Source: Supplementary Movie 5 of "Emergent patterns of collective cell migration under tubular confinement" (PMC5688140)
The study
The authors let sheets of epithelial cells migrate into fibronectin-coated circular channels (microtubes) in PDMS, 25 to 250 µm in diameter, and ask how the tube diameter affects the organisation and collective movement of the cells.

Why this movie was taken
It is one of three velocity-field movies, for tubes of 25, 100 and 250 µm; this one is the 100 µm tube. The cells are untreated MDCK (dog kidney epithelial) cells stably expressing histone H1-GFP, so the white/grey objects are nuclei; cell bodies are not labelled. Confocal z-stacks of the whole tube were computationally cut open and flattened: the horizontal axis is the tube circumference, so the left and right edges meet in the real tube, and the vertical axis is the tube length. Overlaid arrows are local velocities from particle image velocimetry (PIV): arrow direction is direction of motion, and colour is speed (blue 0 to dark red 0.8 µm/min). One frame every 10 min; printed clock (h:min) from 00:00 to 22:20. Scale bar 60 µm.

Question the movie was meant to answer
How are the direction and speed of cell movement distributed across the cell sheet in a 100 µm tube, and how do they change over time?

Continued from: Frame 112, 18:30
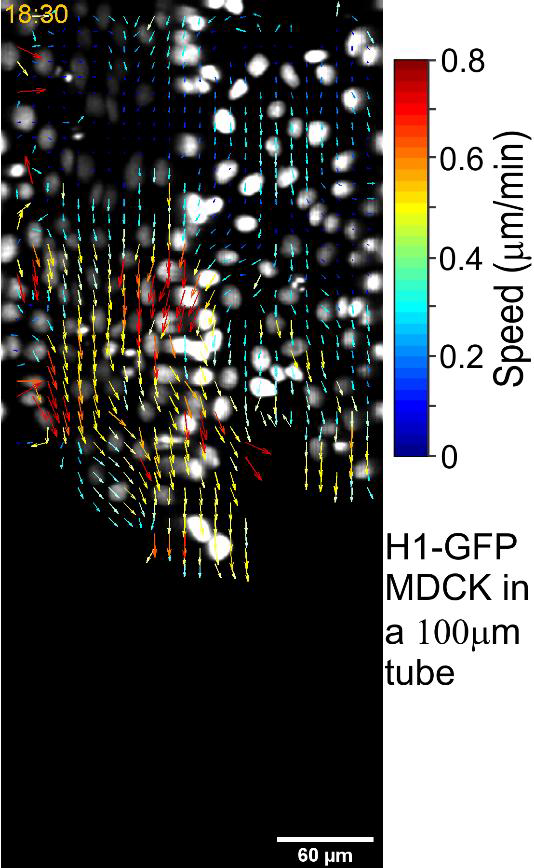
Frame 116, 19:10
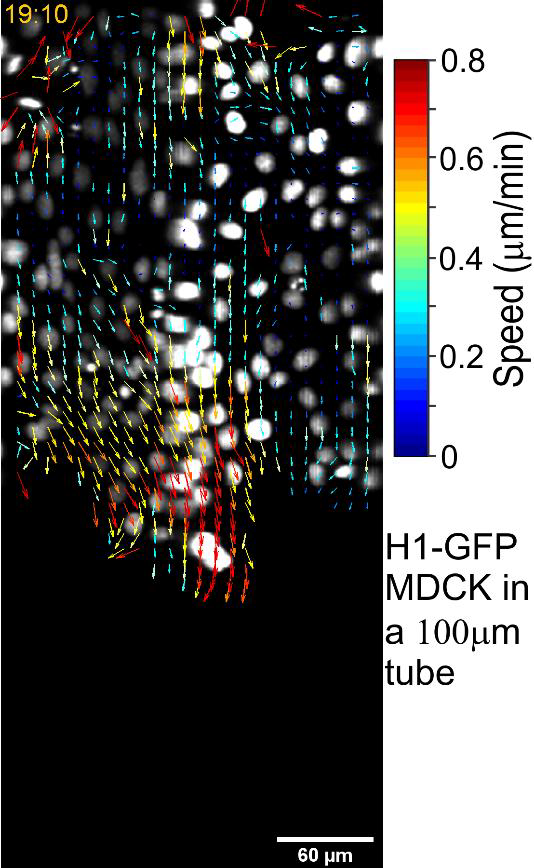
The sheet's pulse has moved forward: its rear rows slow while the recess edge and forward stream catch up with a nearly stalled leader. The leader gains only about 6–8 µm in 40 minutes, whereas a recess-edge nucleus goes about 20 µm deeper and 10 µm around the wall, so the front evens out and last frame's crowding can ease. Only at 19:10 do vectors at the tip reach 0.7–0.8 µm/min, perhaps because followers now push or stop holding it back.

On the opposite flank, a bright-sector edge cell accelerates and covers about 26 µm, while its neighbour just behind moves only about 4 µm. That cell is probably crawling by its own traction toward free wall rather than being pushed.

A narrow inward flow at about 0.5 µm/min reappears along the border near the entrance, with almost motionless cells between it and the front. A border cell divides at the stream's rear: a bar at 18:50 becomes plates about 11 µm apart by 19:00.

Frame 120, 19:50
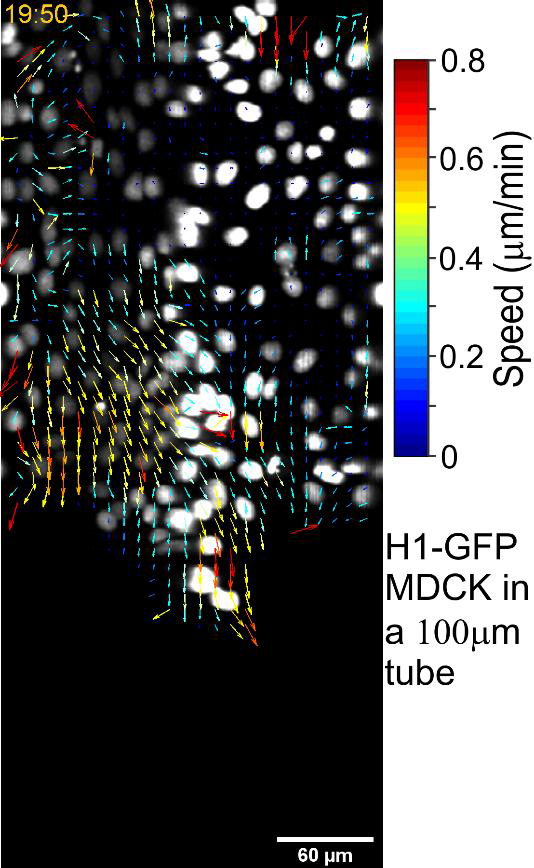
The sheet pushes its tip forward again, and over the interval leader and followers cover similar ground. The tip pair goes about 24 µm deeper in 40 minutes, fastest at first, and nuclei in the border stream cover a similar distance, one just behind the tip about 30 µm. The crowding reported earlier is not building up there. The tip surges at 0.7 µm/min or more until about 19:20, slows sharply at 19:30 and then resumes, while border rows well behind it keep a nearly steady 0.5–0.6 µm/min until 19:40. These rows neither speed up after the tip's surge nor stop with it, so nothing here shows the leaders towing them; they are probably crawling by their own traction, with junctions keeping the column together. Neighbouring interior nuclei barely move, so the coupling sideways is limited too.

A recess-edge cell instead slides about 15 µm around the wall toward the lagging dim sector, whose edge advances at 0.5–0.6 µm/min by 19:40–19:50. The inward flow near the entrance has faded, leaving almost motionless cells there.

The fast opposite-flank edge cell continues about 20 µm inward; its nucleus turns compact and irregular by 19:50, so it is probably entering mitosis.

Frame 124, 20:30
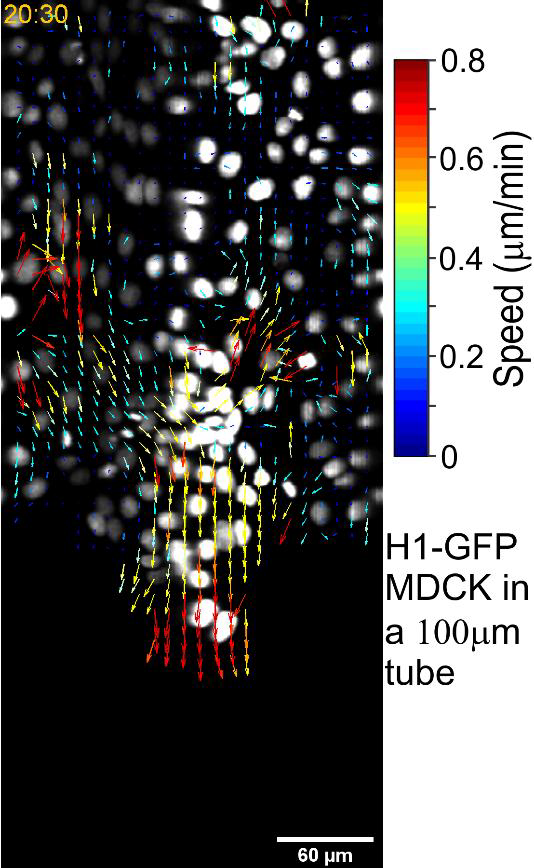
The sheet extends its tip as a finger that slides past a stalled edge. The tip pair and nuclei in the rows just behind all go about 17–24 µm deeper, keeping their spacing, so this column moves as a coupled unit. Beside it, the clustered nuclei at the recess edge barely advance, although dim cells behind them stream obliquely at about 0.5–0.7 µm/min until 20:20. That stream converges on a nearly stationary border cluster, whose nuclei become elongated across the tube and closely packed: probably compression, though overlap is possible. Crowding has therefore returned behind the finger, not within it.

By 20:30 vectors at the tip reach 0.7–0.8 µm/min, while bright-sector cells behind the cluster turn backward at 0.5–0.8; the tissue between should be stretching.

The opposite-flank edge cell divides: a bar at 20:00 becomes two chromosome masses about 14 µm apart by 20:10, then 18–20. Its daughters gain little ground, so mitosis ends its fast run.

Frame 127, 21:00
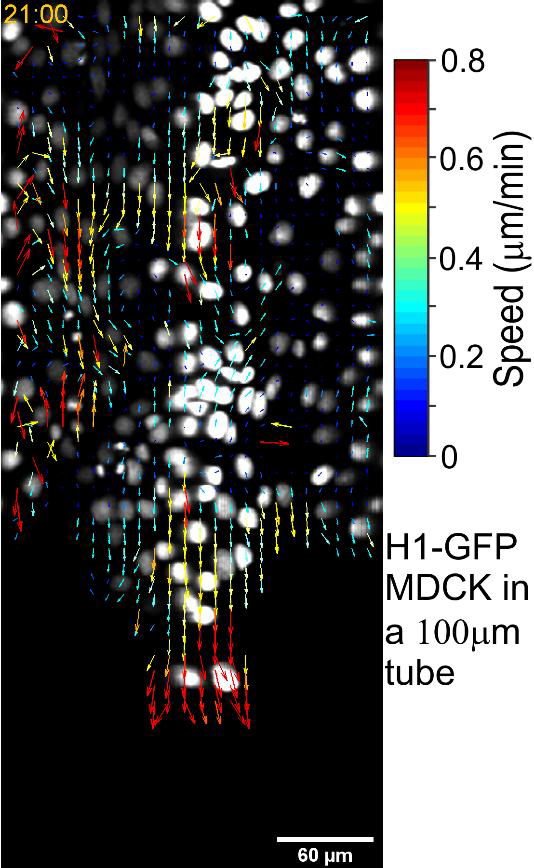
The finger's two leading cells break into the fastest run of the movie and begin to outpace the column they had been coupled to. The tip nuclei go about 32–40 µm deeper in 30 minutes, just over 1 µm/min and fastest around 20:40–20:50, so the 0.8 µm/min scale understates them. Followers go progressively less far, about 23, 20 and 17 µm back along the finger, and the gap behind the pair nearly doubles, from about 20 to 38 µm. This gradient fits leaders crawling by their own traction and stretching the cells behind; pushing would close the gap. The leaders also separate sideways from about 14 to 23 µm, probably spreading onto free wall.

The packed border cluster stays almost still, so the finger draws little on it. Dim cells that streamed obliquely toward it reverse by 20:50, while by 21:00 cells nearer the entrance run inward at 0.5–0.8 µm/min, so a new zone of compression is forming between them. The bright-sector backward flow has subsided.

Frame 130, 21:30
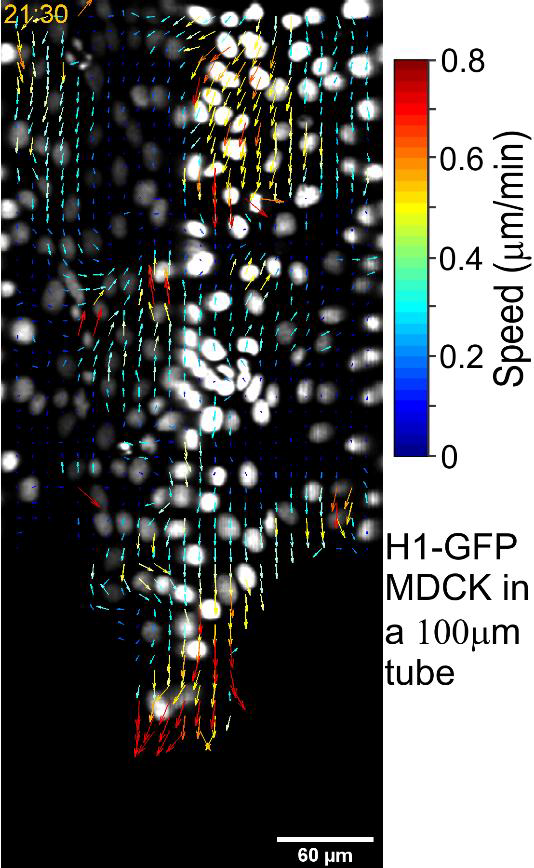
The finger's two leading cells lose their burst while the cells behind them keep coming, so the column is tightening again. The followers move steadily at 0.6–0.75 µm/min, about 17–22 µm deeper, whereas the tip gains roughly 15 µm, pausing around 21:10–21:20 as its nuclei shift around the wall. The gap behind the pair shrinks from about 38 to 30 µm, consistent with stretched cells recoiling or followers crawling. The leaders' sideways separation also did not last: their nuclei now partly overlap, and brightness can no longer tell which leads.

Deeper in the sheet, flow converges. Dim cells behind the front swing around the tube at 21:10, then obliquely back toward the entrance, one nucleus retreating about 11 µm in 20 minutes. Meanwhile bright cells near the entrance build a stream toward the front at 0.5–0.7 µm/min by 21:30. Compression is therefore probably building between these flows, largely independent of the tip.

A border cell in that stream divides: a bar at 21:00 becomes two nuclei 14, then 19 µm apart.

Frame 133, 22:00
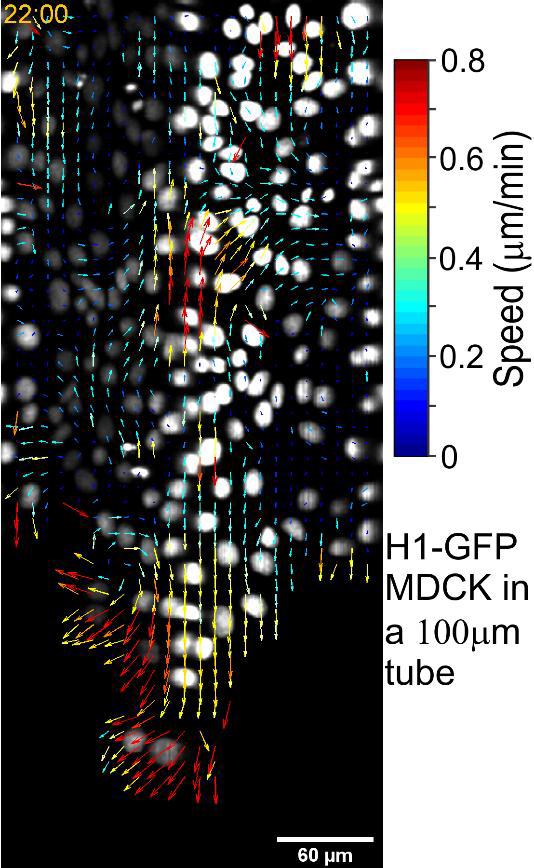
The sheet relieves the collision inside it partly by turning cells around the tube, while its finger surges again. The bright-sector inward stream and the backward border stream converge: reference nuclei in each travel about 13 µm toward each other, closing from roughly 71 to 45 µm. By 21:50 cells between them flow around the wall, a sideways exit from probable compression. The inward stream has largely slowed to about 0.3 µm/min by 22:00, perhaps through contact inhibition or mechanical resistance, but the backward stream still runs at 0.7–0.8 and fans obliquely. As its cells leave, the packed border nuclei become rounder and more separated, so crowding there eases.

At the front, the leaders separate again, advancing about 25–30 µm while angling around the wall toward the dim side. Followers gain roughly 17–24 µm, and the gap widens to about 43 µm, so the tightening reported at 21:30 was brief. Cells on the finger's dim flank turn the same way at 0.5–0.8 µm/min, probably crawling toward free wall.

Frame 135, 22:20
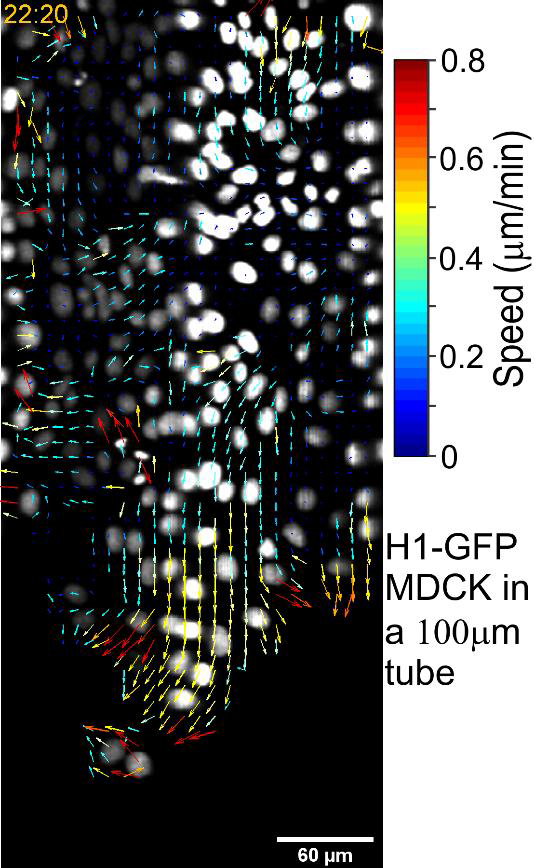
The sheet's internal collision burns out, and the finger may be starting to draw on the rows behind it. Backward-moving border cells go on until about 22:10, one nucleus shifting about 10 µm around the tube and 6 µm back, then nearly stop against the equally still bright cells, probably through crowding or contact inhibition. By 22:20 down-tube vectors of 0.3–0.4 µm/min reach some 50 µm further back from the finger than at 22:10, although nuclei there have hardly moved yet. Tension passed through junctions could spread motion rearward like this, but it rests on one time point, and rows partway back had already moved at about 0.4 µm/min around 21:50 before easing, so it may be another brief episode.

The leaders stop going deeper after 22:10 and slide around the wall, about 12–17 µm in total. Followers gain 9–16 µm, so the gap stops widening, and both tip and column bend toward free wall. The trailing flank also gains about 13 µm.

A dim-sector cell divides behind the edge: a bar becomes plates about 8, then 15 µm apart, explaining part of the opposing fast vectors. After 22 hours coordination is again regional and transient, with no steady flow shared by the whole ring.

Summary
MDCK cells advance along the fibronectin-coated tube as a junction-linked sheet, combining crawling toward free wall with mechanical coupling to neighbours. Only nuclei and velocities are visible, so the forces involved are inferred. The foremost nucleus moved about 410 µm deeper in 22 h 20 min, averaging 0.3 µm/min: roughly 0.2 until 16:50, then nearly 0.6.

At first, regional bursts, reversals and sideways flow produced little net progress, and leadership passed between cells. Three front cells in turn jumped back 9–16 µm and then divided (05:50–06:20, 10:10–10:40, 10:30–11:00). By 14:40 a tip nucleus had crossed the seam, and it then helped fill the lagging side (16:00–16:50). Separate streams joined into a down-tube advance around the whole ring from about 17:00 to 20:00, and a pulse of fast motion reached the front by 19:10. A coupled finger formed by 20:30, and its leaders then outran their followers at just over 1 µm/min. Deeper in the sheet, opposing streams converged until 22:00, partly escaped around the tube, and had almost stopped by 22:20. Cells entering from behind and dividing within the sheet supplied the growing population.

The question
The movie answers partly. Velocity is distributed in patches: streams at 0.4–0.8 µm/min lie beside nearly motionless or backward-moving cells, and directions include down-tube, backward and circumferential. At 11:10, backward motion near the entrance coexists with forward flow nearer the edge. At 16:50, two fast streams flank a still border; at 19:50 and 22:20, forward flow concentrates near the finger while the rear is mostly slow.

Over time, direction changes more than speed. From 07:00 on, mean local speed stays near 0.3–0.4 µm/min, but alignment is moderate until about 11:00, nearly lost at 12:00–15:00, strongest at 17:00–19:00 and weaker again afterwards. Only between about 17:00 and 20:00 does a band of the sheet move down the tube all round the ring, at 0.1–0.3 µm/min in its slowest sector; otherwise streams stay regional and last from tens of minutes to a few hours. Dim nuclei, divisions, edge vectors and the 0.8 µm/min ceiling limit precision. By its scale bar the unwrapped ring is about 240 µm wide, whereas a 100-µm tube should measure about 314, so sideways distances may be underestimated. One tube cannot show the effect of diameter.

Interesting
Division may unseat leaders. Three front cells recoiled before dividing, and a fast edge cell's daughters gained little ground (20:10–20:30), although that cell did not recoil; cells dividing inside streams did not halt them. Cells dismantle integrin adhesions at mitotic entry [PMC9106588], which could weaken front traction. The events are clear, the cause uncertain; block mitotic entry and image adhesions with traction sensors.

Fast motion travels forward as a pulse: along the bright–dim border its peak moves about 175 µm between 17:20 and 19:00, near 1.75 µm/min, faster than the cells themselves. Junctional tension or crowding could carry it. ERK activity waves in flat MDCK sheets run mainly the other way, from leaders to followers [PMC8548211], and rearward spread here is doubtful, resting on one time point at 22:20. Confidence is moderate; test with space–time velocity maps, an ERK sensor and E-cadherin or ERK inhibition.

Converging streams turned partly around the tube before stopping (21:30–22:20). The closed circumference may offer an escape from compression. The flows are visible, but compression is inferred from one main event. Measure cell areas with a membrane marker, and compare tubes with flat strips as wide as the circumference, whose side borders should block such escape.

